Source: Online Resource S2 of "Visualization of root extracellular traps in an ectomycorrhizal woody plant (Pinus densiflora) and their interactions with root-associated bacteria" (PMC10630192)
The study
The authors use microscopy and staining to describe the cells and secretions around the primary root tip of young Japanese red pine seedlings, and test how these interact with bacteria isolated from pine roots. The root cap's outer cells are called root border cells (single) and root border-like cells (in connected layers); the root also secretes mucilage.

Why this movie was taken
It appears to belong to the basic description of the root tip. Seeds were surface sterilised and germinated aseptically in the dark at 25 °C. According to the text, the tips in Online Resources S1 and S2 had not had the overnight pre-soak on wet filter paper and were immersed in a solution for viewing. This is transmitted light microscopy in a single view; the large dark tapered body is the root tip. No fluorescent marker is evident, and the exact liquid or stain is not stated for this file. Magnification, scale, frame interval and playback speed are not given.

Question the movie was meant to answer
What, if anything, happens to the cells and material around the root tip after it is placed in liquid, and where along the tip?

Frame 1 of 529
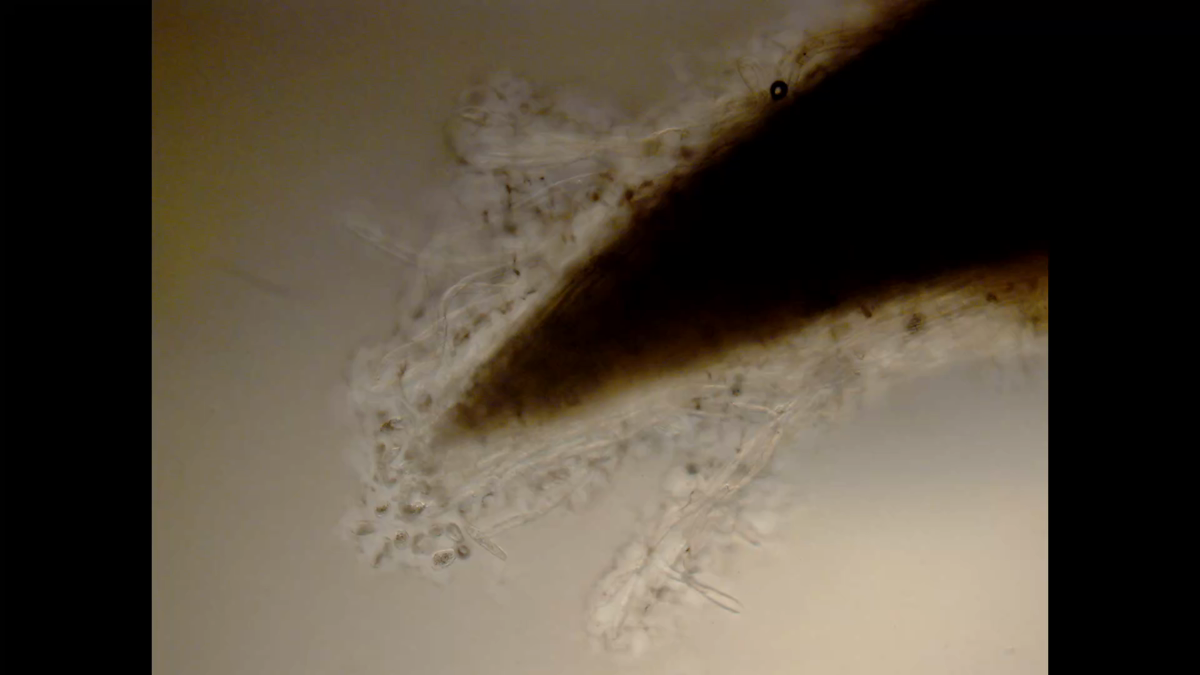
The primary root tip of the pine seedling renews its own covering: in conifers, initials near the apex add cells to the cap while its oldest outer cells loosen. Separation follows when wall enzymes weaken the pectin-rich middle lamella between neighbours. Cells that come away singly are border cells, and those still joined in layers are border-like cells. Together with secreted mucilage, they form a sheath that, in other plants, lubricates the growing tip and can trap or repel microbes. This tip was not pre-soaked, so the movie asks whether immersion itself makes the sheath swell, spread or release cells, and where.

The cap is already partly detached at this first frame. The root body is too thick to pass light, but a translucent coat of shed or loosening cells surrounds it. Along the flanks, long, narrow cells remain joined in strips, and two of these lean outward while still attached at their base, as expected of border-like cells. Around the apex, shorter, rounder cells with granular contents sit in a loose cluster, closer to single border cells. Some cells hold dark brown material, possibly phenolics or shrunken protoplasts. Mucilage is not directly visible without a contrast agent, but it probably holds the apical cluster together.

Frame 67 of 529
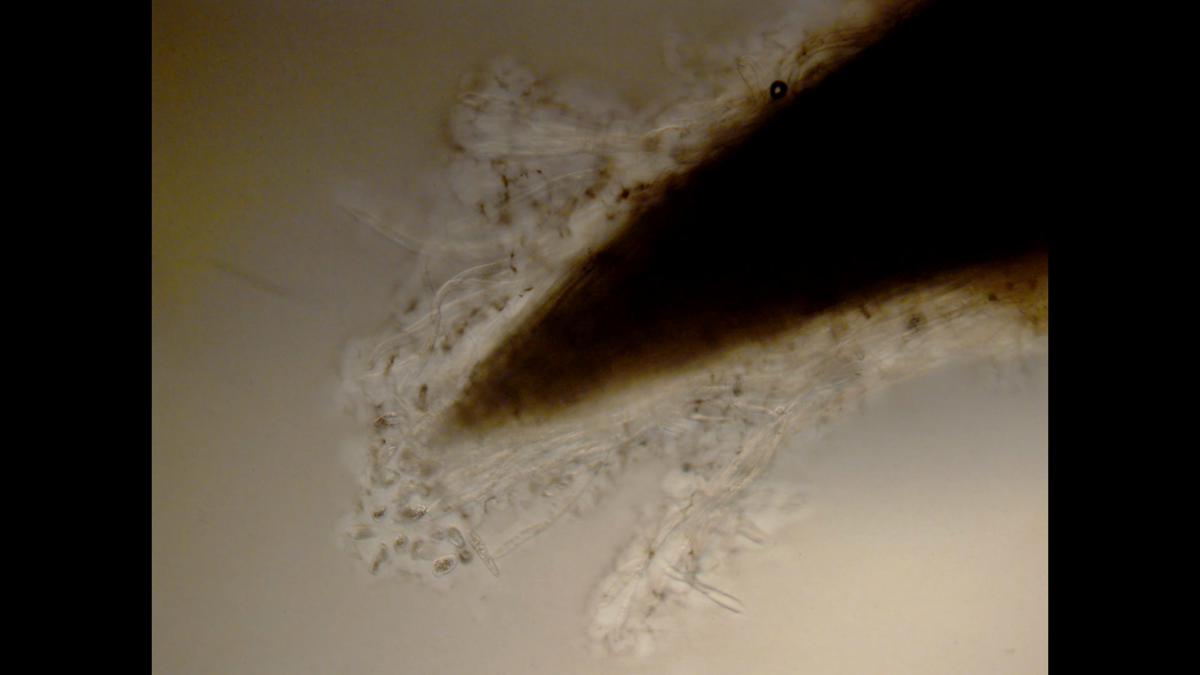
The sheath is loosening and spreading over more than the apex, while the root tip itself shifts only slightly. On one flank, both the long border-like cells just behind the apex and the flap farther back move outward by almost half the length of an oval border cell. Small clear pockets between brown spots in that flap become easier to see. The loose cells beside the apex move the other way, about half as far. The flap on the opposite flank changes little, its coat farther back not at all, and no cell clearly breaks free. Motion in different directions, with a still rear coat, fits swelling of the sheath better than a current carrying everything one way.

The likely driver is water entering dried or compact mucilage: root-cap mucilage in other plants can hold up to about a thousand times its weight of water (PMC11811504), so it could push apart cells whose middle lamellae have weakened. Water uptake by the cells themselves could also inflate the flap or straighten its strips. The gel itself remains unseen, and some cells look sharper through focus, so new outlines are not evidence of newly released cells.

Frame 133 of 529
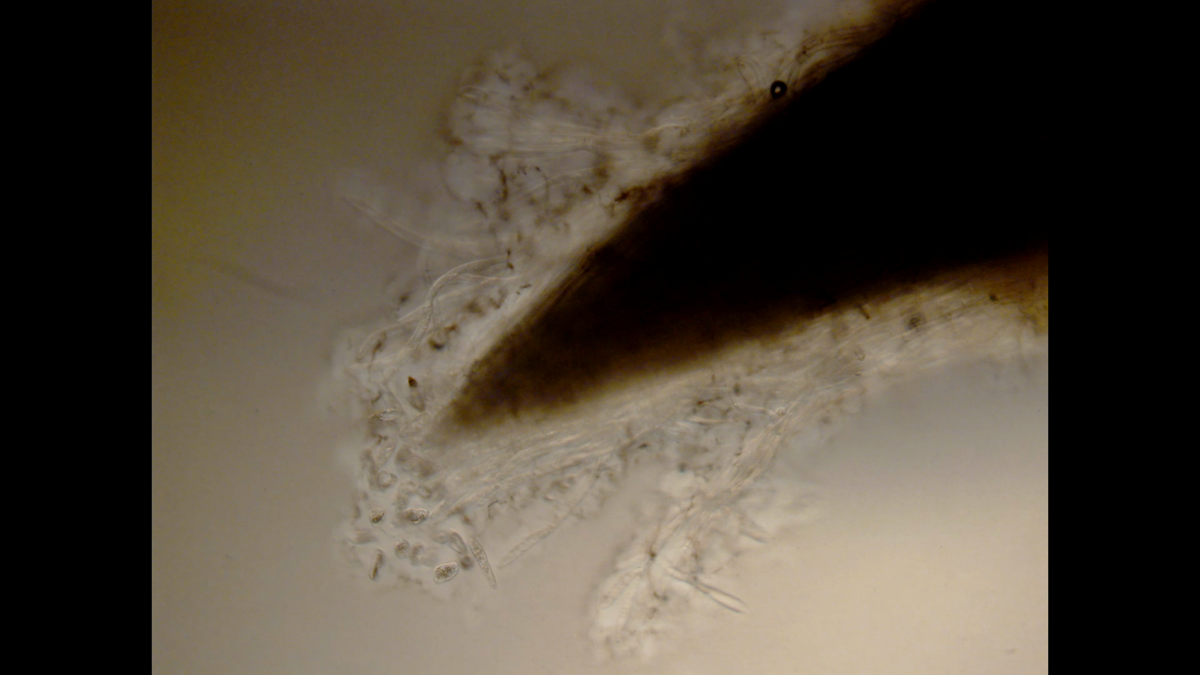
The sheath keeps spreading, now mostly along one flank just behind the apex. There the small brown-filled cells between the root surface and the curved border-like strips drift steadily outward, while the root tip follows by only a small fraction of that distance. The flap behind them, which spread just as fast at first, has slowed to less than half that speed, as a swelling layer would when it nears its limit. The strips bow out too, but their rear ends move less, so they probably remain anchored to the cap. Cells beneath the strips move about as far as the strips and spread apart, whereas the strips do not, so expansion of material close to the root is a better explanation than straightening of the strips alone. Hydrating mucilage is the likely material, though it remains unseen.

One short cell near the apex gradually shows brown material concentrated at one end. It is also shifting, so it may be turning or coming into focus rather than redistributing its contents.

The cells beside the apex creep obliquely outward but stay clustered, suggesting something still holds them together. A long spindle-shaped cell at the edge of this cluster has swung by about 20° since the start, so it can turn freely. No cell clearly swims free.

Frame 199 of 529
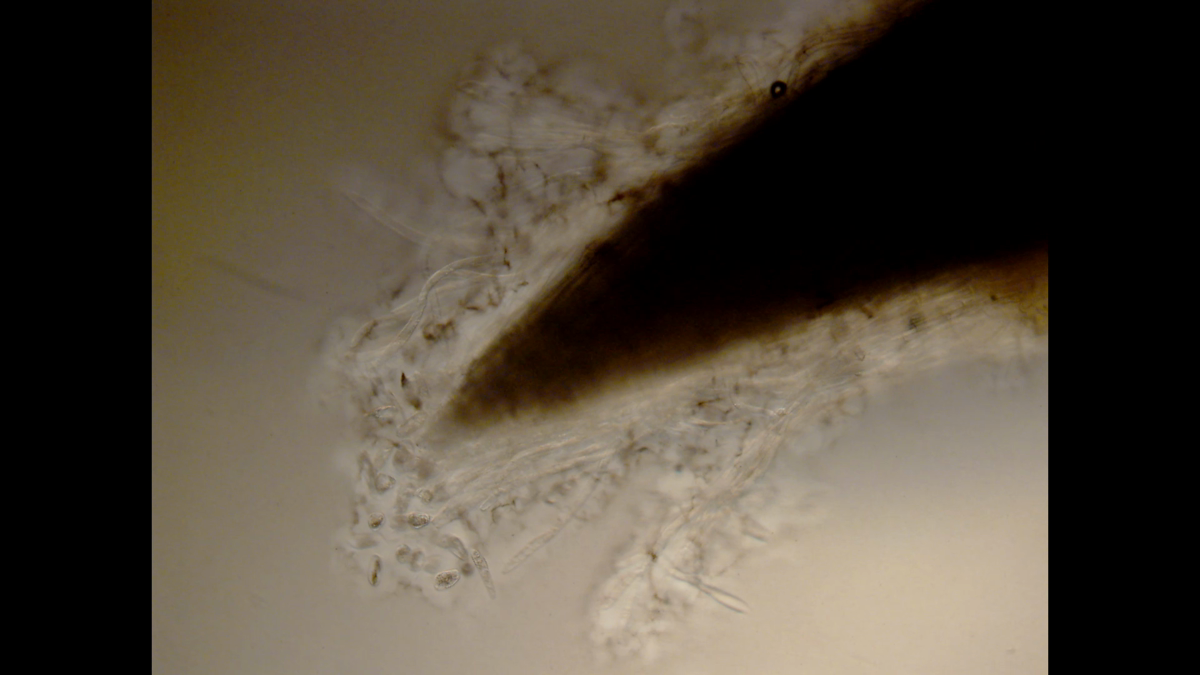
The sheath continues to expand around the apex, and its cells are being carried apart in different directions. Brown-filled cells and border-like strips on the flank just behind the tip move sideways, away from the root. Rounder cells on the other side of the apex creep obliquely, partly forward and partly toward the opposite flank, and gaps between several of them widen slightly. The root tip drifts only slightly toward the brown-cell flank. The flap on that flank still spreads at about a third of its first speed, and the opposite flap barely moves. This diverging pattern strengthens the case for a hydrating gel between the cells: a current would tend to carry them together, and the oval cells do not enlarge enough to account for the wider gaps. Swelling at the apex probably reflects more mucilage or weaker cell-to-cell attachment there.

The dark end of the cell beside the apex becomes narrower and more pointed, while a second brown mass appears at the opposite end of the pale region between them. These could be two neighbouring bodies, one of them coming into focus, or the contents of one cell drawn to its ends. The movement remains slow and continuous, and no cell clearly leaves the sheath, so this is still loosening rather than release.

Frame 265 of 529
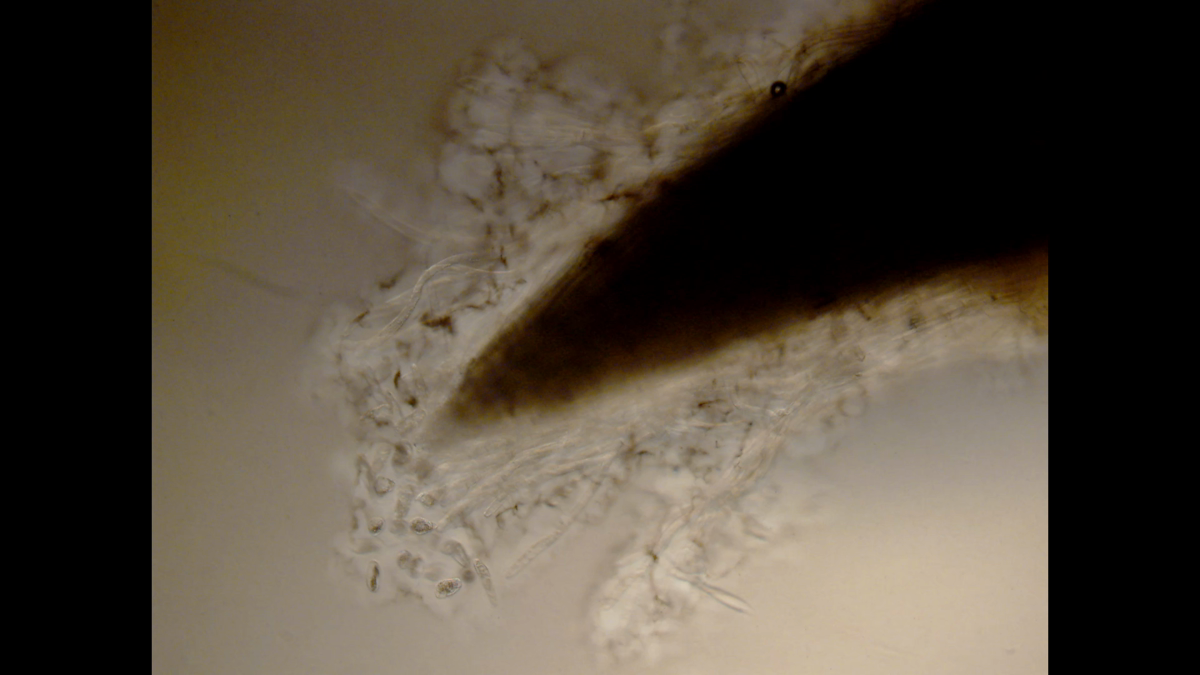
The sheath is still swelling around the apex, and the swelling now seems to be spread through its depth. Among the rounder cells beside the apex, those close to the root barely move, those in the middle creep obliquely outward, and the outer oval cells travel farthest. On the opposite flank, brown-filled cells near the outer edge also move out several times more than those nearest the root. A gel taking up water throughout would produce this gradient, because each cell is carried by all the expansion between it and the root. This refines the earlier emphasis on material close to the root, although the mucilage remains unseen.

The curved border-like strips bow slightly farther out. In the flap behind them, brown material now forms thin partitions around clear rounded pockets as the flap slowly spreads. The opposite flap hardly shifts as a whole, so its cells are probably more firmly joined, although rounded clear compartments with thin edges show near its base. Such pockets could be swollen cells or trapped gel.

The dark tip beside the apex has thinned to an arc, and the second brown mass at the other end is now as distinct, so two separate bodies are more likely than one turning cell. Brown contents look sharper in several cells at once, which a focus change could explain. No cell clearly detaches.

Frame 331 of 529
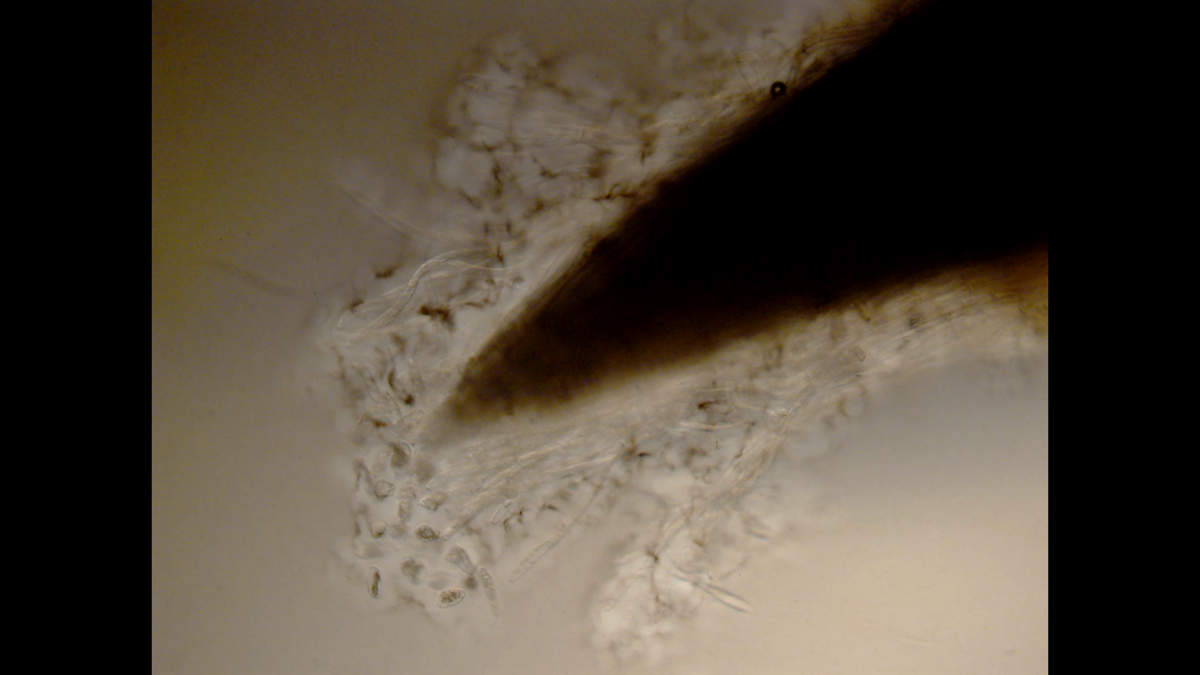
The sheath is still stretching around the apex, but its two sides begin to behave differently. Brown-filled cells on the flank just behind the tip move outward more slowly than before, while the oval cells on the other side speed up and turn from an oblique path to one almost straight sideways, away from the root's long axis. The slowing flank is what mucilage would do as it fills with water. The quickening side suggests that something there is yielding, perhaps an attachment that had held the cells back. The depth gradient persists: cells next to the root scarcely move, and outer ones travel farthest. The oval cells keep the same size as their gaps widen, so water entering the material between them remains more likely than their own enlargement, although the gel is unseen.

Beside the apex, the thin dark arc looks paler and the second brown body sharper. Between them lies a clear rounded space bordered by a pale spindle-shaped cell. This resembles the clear pockets in the rear flap and argues against a single shrinking cell, though focus contributes to the sharper outlines.

The flap on the brown-cell flank spreads only slowly now, and the opposite one is nearly still. The outer cells spread with their neighbours and none clearly escapes, so the swollen matrix probably still holds them.

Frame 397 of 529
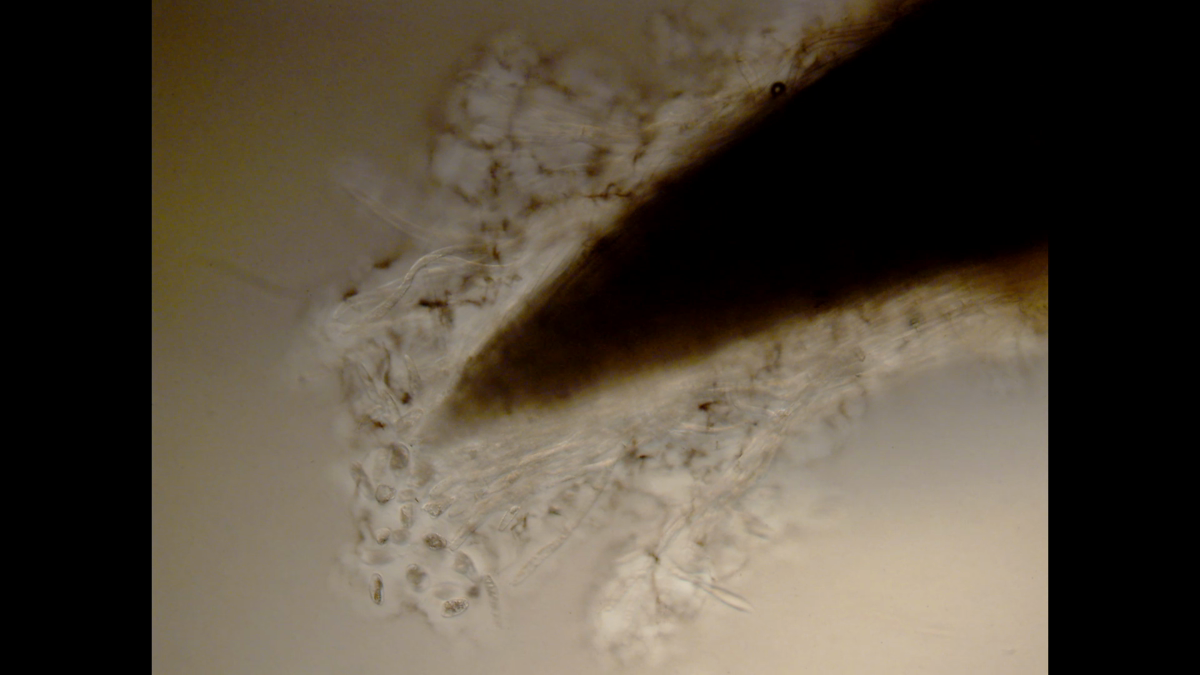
The sheath is still opening at the apex, and on the oval-cell side the stretch is now concentrated in its inner part. The outer oval cells move sideways nearly together, faster than before, and their spacing changes little, whereas cells immediately beside the apex move much less. Long border-like strips lie under these cells: their free ends near the apex swing outward about as fast as the oval cells, while their rear bases hardly move. The cells are therefore probably being carried on strips that bend away from their attachments, perhaps pushed by deeper gel that still takes up water. The outermost mucilage, wetted first, may be nearing full hydration; it remains unseen, so this is a guess.

On the brown-cell flank the stretch is less localised: displacement keeps rising from the root surface to the outermost cells, and the whole flank is no faster than before.

The oval cells keep their size, so their own enlargement explains little. In contrast, rounded clear compartments near the base of the flap on their side look larger than earlier, so some shed cells or gel-filled spaces may themselves be swelling. Several elongated cells beside the apex show clearer outlines, probably from turning or focus. The rear flaps otherwise hardly change, and no cell clearly breaks away, so the sheath still holds together.

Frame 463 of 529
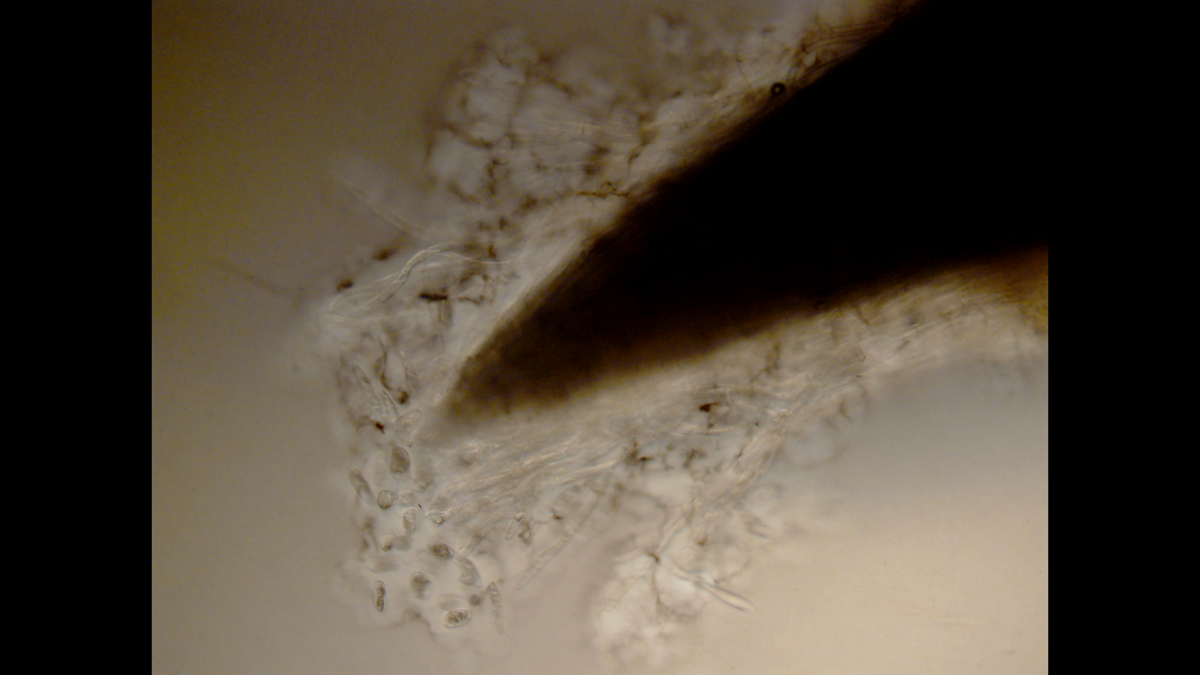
The sheath is still opening, with the loose cells on either side of the apex moving apart, so the material around them probably has not stopped swelling. Brown-filled cells and border-like strips on one flank move outward, a little more slowly again, while the oval cells move the opposite way at least as fast. The brown-tipped cells directly in front of the apex hardly shift. The oval cells still move mainly sideways from the root's long axis, so the sheath widens more than it lengthens.

Swelling mucilage could do this if the front cells are held more firmly or have less gel around them. Border-like layers swinging out from attached bases very probably contribute on the oval-cell side, since their free ends keep pace with the cells lying over them. The oval cells near the apex still move least, and the outer ones travel almost together without spreading further from each other, again placing most of the stretch in the inner sheath there.

The oval cells look paler and more sharply outlined, but a focus change explains this better than lost contents. The rear flaps stay nearly fixed, and no cell clearly escapes.

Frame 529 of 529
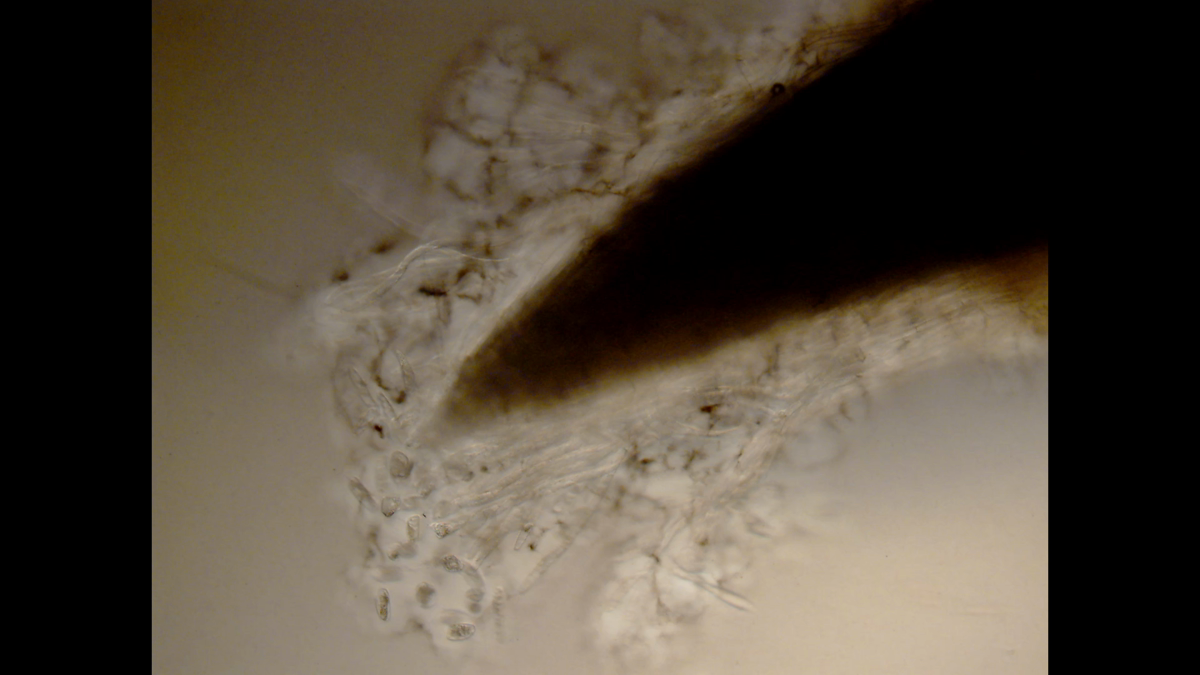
The sheath is still expanding when the movie ends, so the spreading around the apex has not visibly reached its limit. Its two sides now differ strongly: the oval cells make their fastest movement yet, nearly twice as far in this interval as at the start, while brown-filled cells on the opposite flank move the other way at little more than half their early speed. On the oval-cell side, cells beside the apex shift least and the outer ones travel almost as a block, so most of the opening again lies in the inner sheath. The border-like strips beneath them fan apart there, with free ends moving about as fast as the oval cells and bases almost still. Those cells keep the same size, so deeper mucilage taking up water, together with strips bending outward as attachments yield, remains the likeliest driver, though the gel itself is not seen.

The brown-tipped cells in front of the apex and the rear flaps barely move. Small dark bodies become visible among strips beside the apex, probably through focus rather than new secretion.

Overall, the movie shows gradual loosening that lasted longest around and just behind the apex, after an early spread of one rear flap. No cell clearly escapes, suggesting that gel or remaining wall contacts still hold the cells together.

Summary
The pine root cap sheds its outer cells as single border cells around the apex and as joined border-like strips along the flanks (also reported for this species, PMC11811504). Mucilage probably holds them together. At frame 1 this sheath was already loose. By frame 67 brown-filled cells on one flank and the flap behind them had moved outward, and oval cells beside the apex had begun to move the other way. The flap slowed sharply by about frame 90, while clear pockets opened inside it. Through frames 133–265 the two apical groups kept separating, and outer cells travelled farthest. From about frame 265 the sides diverged in behaviour: the brown-cell flank slowed, while the oval cells sped up and moved sideways on strips that fanned out from nearly still bases. Over the movie the oval cells moved about two to three cell lengths and the gaps between them grew by roughly a quarter, but their own size did not change. The root tip shifted too, by about half a cell length, mainly toward the brown-cell flank. Expansion continued at frame 529, with no clear cell escape. The frame interval is unknown, so I cannot give real times or rates.

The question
The movie partly answers the question. In liquid, the sheath gradually expanded and its cells spread apart, most clearly beside and just behind the apex. One rear flap spread early, while the opposite flap moved little, its coat farther back did not move, and cells directly in front of the apex moved less. Opposite movements on the two sides argue against simple drift in one current, and the still rear coat argues against stage drift. In a companion movie of another tip (probably Online Resource S1), a compact sheath fans out in the same way after liquid reaches it, which supports wetting as the trigger.

The movie does not establish the cause, because mucilage is unseen, the liquid is unspecified and there is no pre-soaked or non-swelling control. Water entering mucilage fits the slowing regions best; bending strips probably add to the movement of the oval cells. It shows no clear release of single cells and ends before movement stops. Fresh secretion cannot be separated from hydration of existing material.

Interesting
First, brown spots in one rear flap become a network around clear pockets (frames 1–529), and a similar clear space opens between two brown bodies beside the apex. Rounded compartments near the base of the opposite flap also widen, by roughly two-fifths from frame 265 to 529. Swelling cells or gel may be squeezing brown residues into thin partitions. I am fairly sure of the pattern, less of its cause, since focus drifts slowly too. Wall, mucilage and phenolic stains with optical sectioning could test it.

Second, the oval cells nearly double their speed while the opposite flank slows by about two-fifths in the same frames. Uneven playback would change both alike, so the difference is real. Slowing is expected of a gel nearing full hydration; speeding up suggests attachments yielding and strips swinging free. Confidence is good for the difference, low for its cause. Timed tracking, with and without pectinase or at different osmotic strengths, would help.

Third, oval cells keep their size and granular contents through frame 529, whereas others nearby look brown and shrunken. Border cells may therefore include intact and dying populations with different roles. Confidence is moderate for the difference, low for viability. Fluorescein diacetate with propidium iodide could test viability; iodine would show whether the granules are starch.

